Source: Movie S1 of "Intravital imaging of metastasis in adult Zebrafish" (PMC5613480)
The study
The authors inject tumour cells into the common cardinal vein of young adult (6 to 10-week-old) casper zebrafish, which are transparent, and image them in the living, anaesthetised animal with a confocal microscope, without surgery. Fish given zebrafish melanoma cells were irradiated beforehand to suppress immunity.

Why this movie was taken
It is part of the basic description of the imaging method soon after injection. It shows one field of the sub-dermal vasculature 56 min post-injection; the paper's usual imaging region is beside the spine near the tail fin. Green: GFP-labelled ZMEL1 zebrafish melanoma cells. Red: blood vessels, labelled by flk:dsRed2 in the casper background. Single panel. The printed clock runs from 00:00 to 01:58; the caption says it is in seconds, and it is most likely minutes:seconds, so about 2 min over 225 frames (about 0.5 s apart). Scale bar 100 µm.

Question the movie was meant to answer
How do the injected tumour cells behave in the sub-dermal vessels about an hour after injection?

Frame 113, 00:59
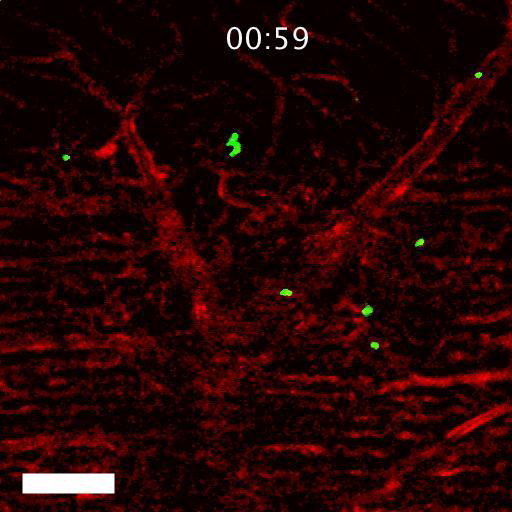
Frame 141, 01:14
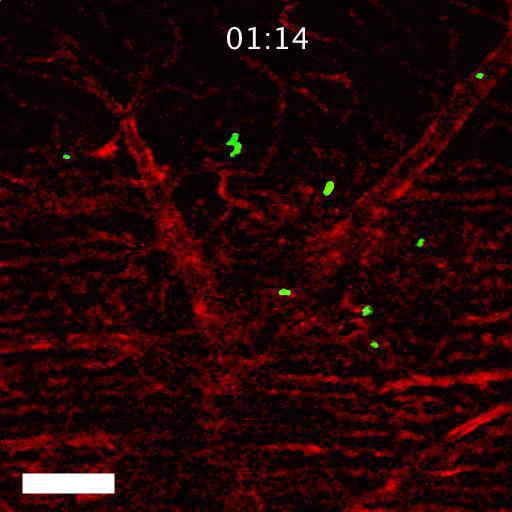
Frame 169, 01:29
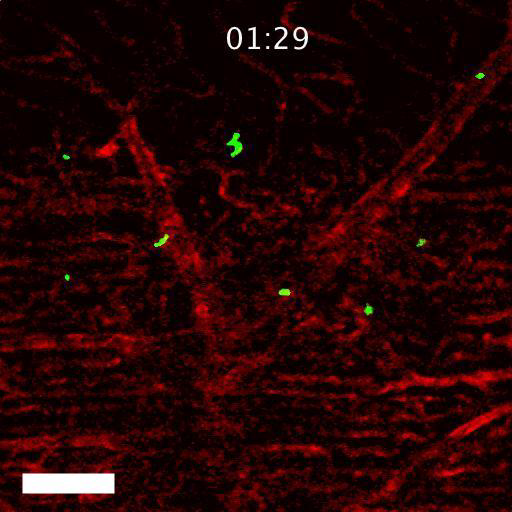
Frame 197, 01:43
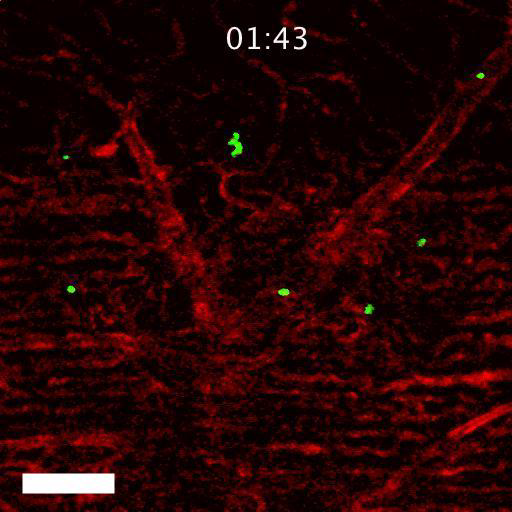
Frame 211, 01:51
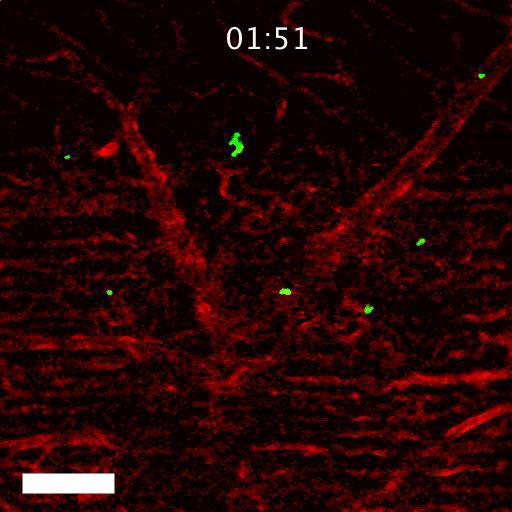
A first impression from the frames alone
Tumour cells stop for many seconds and then resume, in the same field where six objects never move. Frames show one cell arriving at 00:53, holding for about 26 s and then disappearing. Another barely moves from about 01:31 to 01:46, then creeps, accelerates and leaves by 01:55. Six neighbouring objects hold throughout. Inference: arrest at about 1 h is a range of dwell times, not a single event, so a still image would overcount lodged cells. The cause of release (deformation, pressure change or failed adhesion) is not visible.

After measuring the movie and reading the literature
Some tumour cells pause briefly, then move on
In one adult zebrafish an hour after injection, two melanoma cells sat still in the small-vessel bed for about 26 and 16 seconds and then crept off, while six nearby cells stayed put for the whole two-minute movie.

What could not be tested comes first: the movie has no plasma dye, no depth stack and no adhesion block, so why cells stop or leave is unknown. What can be seen is that two melanoma cells in one adult zebrafish stopped for about 26 and 16 seconds and then left, while six others stayed for the whole two minutes.

The first cell arrives at 50-100 µm/s, stops dead 39 µm from the cell at the vessel junction and stays for 49 frames with a jitter under half a micrometre. It then slides off, shrinks and is lost for two frames. A cell of similar size appears nearby and moves away. No other moving object came within 45 pixels of that spot in the 168 frames outside the event, so the link is likely, though not observed. The second cell slows, rests, creeps in fits and ends at 54-88 µm/s, in view throughout. Six neighbours are present in 225 of 225 frames; a seventh fades in place. Four shorter stops or slow passages of 3-6 s were not in the first reader's list.

Tight fit is the likeliest cause, since the authors measured arrested cells as wider than the narrowest nearby vessel point. The way cells leave does not settle it. Three of six exits speed up gradually, including both long ones, as squeezing would give; two of six are jumps within one frame, as detachment or unplugging would give; one was lost from view. A brief shake of the field comes a few seconds before the second cell moves. The first cell also dims somewhat more than its neighbours, so sinking out of focus may add to its disappearance.

The companion movie at 140 minutes shows no release in about 10-12 objects. It was chosen to show stable arrest, so it neither confirms nor refutes a spread of dwell times. The idea of such a spread is partly supported, for this field only. The warning about still images holds modestly: during each long hold about one of seven or eight motionless objects was temporary.

The paper calls cells flowing or stably arrested and plots no dwell or release in any of its four figures. A review I opened treats transient trapping as established but says the time spent trapped is unknown. What is new is a small, direct reading of those times in an adult fish.

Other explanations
1. Adhesion and detachment, alone or with tight fit, about 25%. For: 2 of 6 sudden exits. Against: 3 of 6 gradual. Needs blockade; not testable here.
2. Local flow stop and restart, about 15%. For: cell 1 starts to leave at frames 148-150 and another cell jumps at frame 152, over 100 µm away. Against: one close pair among about 6 releases is expected by chance (rough estimate), and other cells moved during both holds (frames 127-147 and 174-182). Local plugging is untested.
3. Leaving the focal plane. Rejected for cell 2, which moves in view from frame 203 to 218. Not fully excluded for cell 1: its signal falls 18% during the hold, against 10% for F, 14% for B, about 1% for E, and it shrinks as it goes. Against: sideways slide, and a size-matched object 27 px away in an otherwise empty area. About 15% for cell 1.
4. Tissue twitch releasing cell 2, about 5%. Field disturbed at frames 193-196, 3-5 s before the creep, and at 208-213 during it; the six static cells stayed.
5. Splice or tracking artefact, under 3%: no repeated frames, and the same detector holds fixed cells fixed.

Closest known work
Nearest: PMC10196185 (opened in passages), a review: most circulating tumour cells are arrested transiently in the first microvascular bed; some escape; the time spent trapped in capillaries is 'still unknown', and the frequency of escape and whether it is active or passive 'are not clear'. Same: transient arrest and escape as known behaviour. Left as new: seconds-long holds read directly in adult zebrafish dermal capillaries, for 2 cells (plus 4 short events).
PMC7411039 (opened, one passage): human cells tracked in embryo vessels, differing in speed and adhesion; no dwell times in that passage.
PMC8495265 (opened, passages): cells arrest as clusters in embryo tail within 2 h; no release in the passages seen.
PMC8222393 (opened for search words, no match).
PMC9072532 (abstract only): cancer cells pushed through artificial capillaries. Follain 2018 and Au 2016 are known to me here only through the review.

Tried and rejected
Creep as the general way out: rejected, only 3 of 6 exits. Synchronous field-wide release: one close pair only, about chance (rough estimate). Tissue jerk as a common trigger: precedes cell 2's release by seconds but no comparable disturbance precedes cell 1's. Focus loss: rejected for cell 2, open in part for cell 1. Fragment of junction cell F as the frame 153-154 object: F's area did not drop at those frames. Drift script failed once, rerun. Searches for known embryo studies of transient arrest did not return them, so their absence is not evidence of novelty.

